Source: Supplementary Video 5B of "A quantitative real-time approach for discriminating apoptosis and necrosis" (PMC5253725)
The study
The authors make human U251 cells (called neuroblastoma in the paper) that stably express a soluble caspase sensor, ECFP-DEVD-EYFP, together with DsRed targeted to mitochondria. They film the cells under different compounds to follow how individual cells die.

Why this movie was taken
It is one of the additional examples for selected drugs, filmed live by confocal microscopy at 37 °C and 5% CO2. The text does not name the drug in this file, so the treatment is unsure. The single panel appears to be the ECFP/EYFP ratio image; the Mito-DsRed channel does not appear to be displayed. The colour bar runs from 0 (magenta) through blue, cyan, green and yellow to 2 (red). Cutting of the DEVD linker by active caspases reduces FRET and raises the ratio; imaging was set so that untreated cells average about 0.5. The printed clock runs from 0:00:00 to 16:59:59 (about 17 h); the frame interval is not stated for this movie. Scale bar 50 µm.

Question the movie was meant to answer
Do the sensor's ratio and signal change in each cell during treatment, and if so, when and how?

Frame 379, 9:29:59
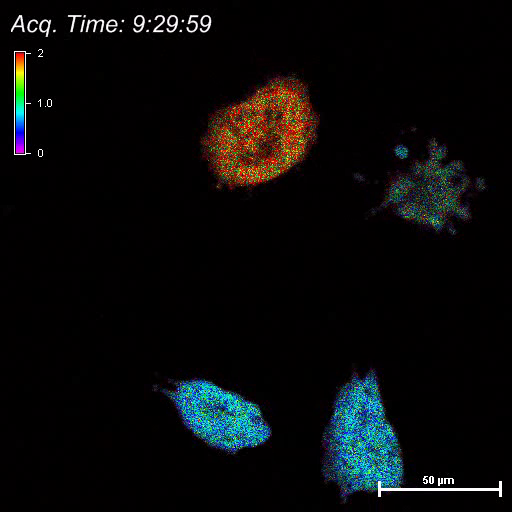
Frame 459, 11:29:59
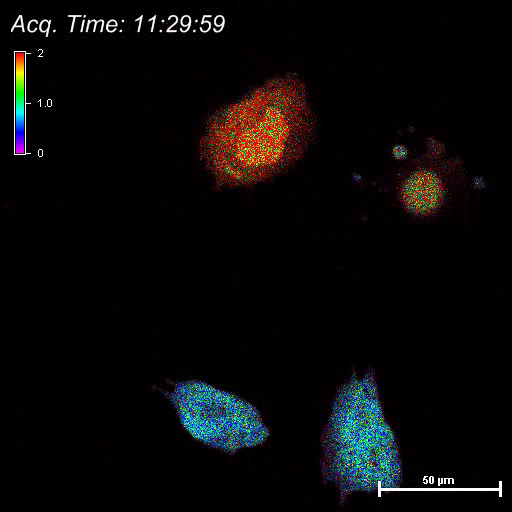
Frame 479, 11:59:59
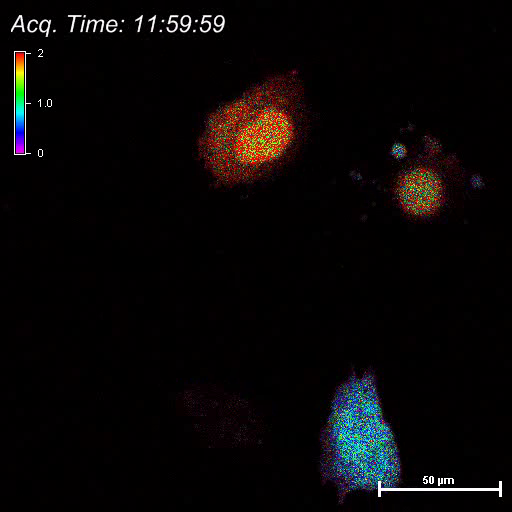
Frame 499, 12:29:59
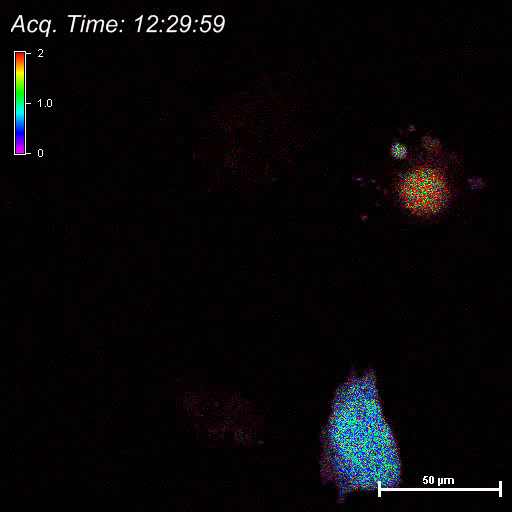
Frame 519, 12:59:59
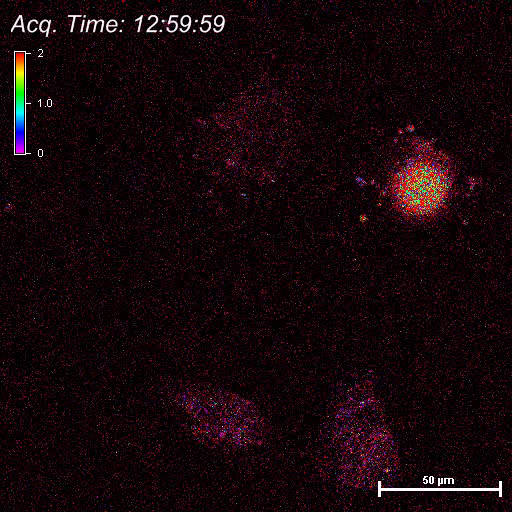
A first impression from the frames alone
The nucleus holds cleaved probe while the cytosol around it drains. Seen: probe fills the nucleus by 11:00, then the nucleus outshines a dimming cytosol at 11:30 and 12:00 and is empty by 12:30. Established: each cut half is roughly the size of a single fluorescent protein, which normally crosses nuclear pores within minutes. If the envelope had become leaky enough to fill, the nucleus should drain along with the cytosol. Inference: the nuclear probe may be bound or trapped in a gelled nucleus, pores may have closed again, or the cytosol may look dim because it flattened. The order (excluded, filled, then retained) is not explained by a simple leaky envelope.

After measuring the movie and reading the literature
A dying cell's nucleus outshines its fading cytosol
In one of four filmed cells, about three hours after its caspase sensor was cut, the nucleus became two to three times as bright as the fading cytosol for about an hour before both went dark together; uneven thinning of the cell probably explains part of this, but that was not tested.

What decides between the explanations, a z-stack, FRAP or a membrane dye, is not in these data. The sequence is seen; its cause is untested. It is clear in 1 of 4 cells here (1 of 2 with cleaved probe) and in none of the other movies as far as they were examined.

The movie has 35 true images, 30 min apart. Supplementary Figure S1 shows the same cells and names valinomycin, and Video 5A shows them in merged channels. In both movies the upper left nucleus is darker than its cytosol at 10:00 (0.78, 0.77), brighter at 11:00 (1.32, 1.33), and 2.4 to 2.9 times as bright at 12:00. By 12:30 both are empty. The bright body lies within the mitochondrial ring and covers 67-86% of the earlier dark nucleus, so it is probably the nucleus.

Is the cytosol draining while the nucleus holds? Raw values say it could be: nuclear ECFP is flat while the ring around it falls from 106 to 38, and the whole-cell total falls 43% in 5A or 22% in 5B. Normalised to the lower right neighbour, which fades too, the nucleus gains and the total is flat to 11:30, then down 12%. Normalised to the lower left neighbour, the total falls 11-15% by 11:30. Both neighbours are themselves dying, so the amounts do not settle it.

The pattern of loss is more telling, because it needs no reference cell. The right side of the cytosol loses 60-70%, the upper left about 5%. A soluble protein should even out across connected cytosol within minutes (established knowledge). I infer that the right side thinned or retracted, so much of the contrast is probably geometry. Nucleus and cytosol are then empty in the same image, as expected if the nuclear envelope is open when the plasma membrane fails; 30 min spacing cannot prove they emptied together.

A residue remains: beside the brightest cytosol the nucleus is still about 2.1 times as bright, against 1.5 in this cell early on. Retention by binding therefore stays a real rival, at about 25%.

In the other valinomycin movie one cell goes from dark nucleus to even to empty. The upper right cell here has a bright body for two hours, but it rounds and grows, and blister-like bulbs outlast their cytosol under H2O2, so I do not count it.

The paper shows the 12:00 image without discussing it. Leaky nuclear envelopes in apoptosis are reviewed. What is left as new is one cell's order of events.

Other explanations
1. Probe retained in the nucleus (bound, gelled) while cytosol really leaks, the first reader's idea. For: raw nuclear signal is flat while raw cytosol falls; N/C about 2.1 on the thick side; total falls with three of four ways of scaling. Against: lopsided loss; nuclear probe is gone one image later. Untested. About 25%.
2. Pores re-seal. For: fits excluded, filled, retained. Against: no direct evidence; caspase damage to pores is reviewed as raising permeability. About 5%.
3. Probe-filled blister over the nucleus. For: blister-like bulbs in H2O2 movie; the upper right body rounds up and grows from 14 to 19 µm; 14-33% of the dark hole lies outside the bright body. Against: oblong, inside the mitochondrial ring, no growth from 11:30 to 12:00 (2,055, 2,066 px). About 10%.
4. Focus shift alone. For: mitochondrial ring also dims (red 129, 77, 48). Against: other cells stay in view. About 8%.
5. Display or bleaching artefact. For: brightness drifts, rescaling obvious after 12:30. Against: both channels and both movies agree, and N/C is within-image. About 2%.

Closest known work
Nearest: PMC7184752 (opened at selected passages), review of caspase-dependent and -independent rises in nuclear envelope permeability in apoptosis, including nuclear entry of a 104 kDa protein. Same: nucleus opens to cytosolic protein. Left as new: the order excluded, filled, brighter than cytosol, empty, for cleaved sensor in one cell; not found in the passages read.
PMC5682879 (opened): GFP and tdTomato lost from pyroptotic macrophages after pore formation, separable from lysis. Different: pyroptosis, no nucleus/cytosol comparison in passages read.
PMC12807876 (opened): nuclear swelling and lysis under hypotonic or ferroptotic stress; nuclear rupture sometimes precedes plasma membrane rupture. Different stress and probe.
PMC8720079 (opened): gradual size-dependent permeabilisation in secondary necrosis. Different: dextrans, flow cytometry.
PMC10476967 (abstract only): sublethal caspase trimming of pores leads to nuclear accumulation of cytoplasmic proteins.

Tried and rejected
Claiming conserved total probe: withdrawn as a firm result, since it holds with only one of two reference cells and not in raw values. Display rescaling as cause: rejected. DsRed entering the nucleus: not pursued, red/blue there stays near 0.65 from 9:30 to 12:00, so crosstalk is possible. First automated hole overlap segmented the wrong cell; repeated on the right cell. Nuclear swelling: areas depend on threshold (about 1,500-2,500 px; a merged outline of 3,973 at 11:00), not claimed. Video 1A was refused by the session limit.

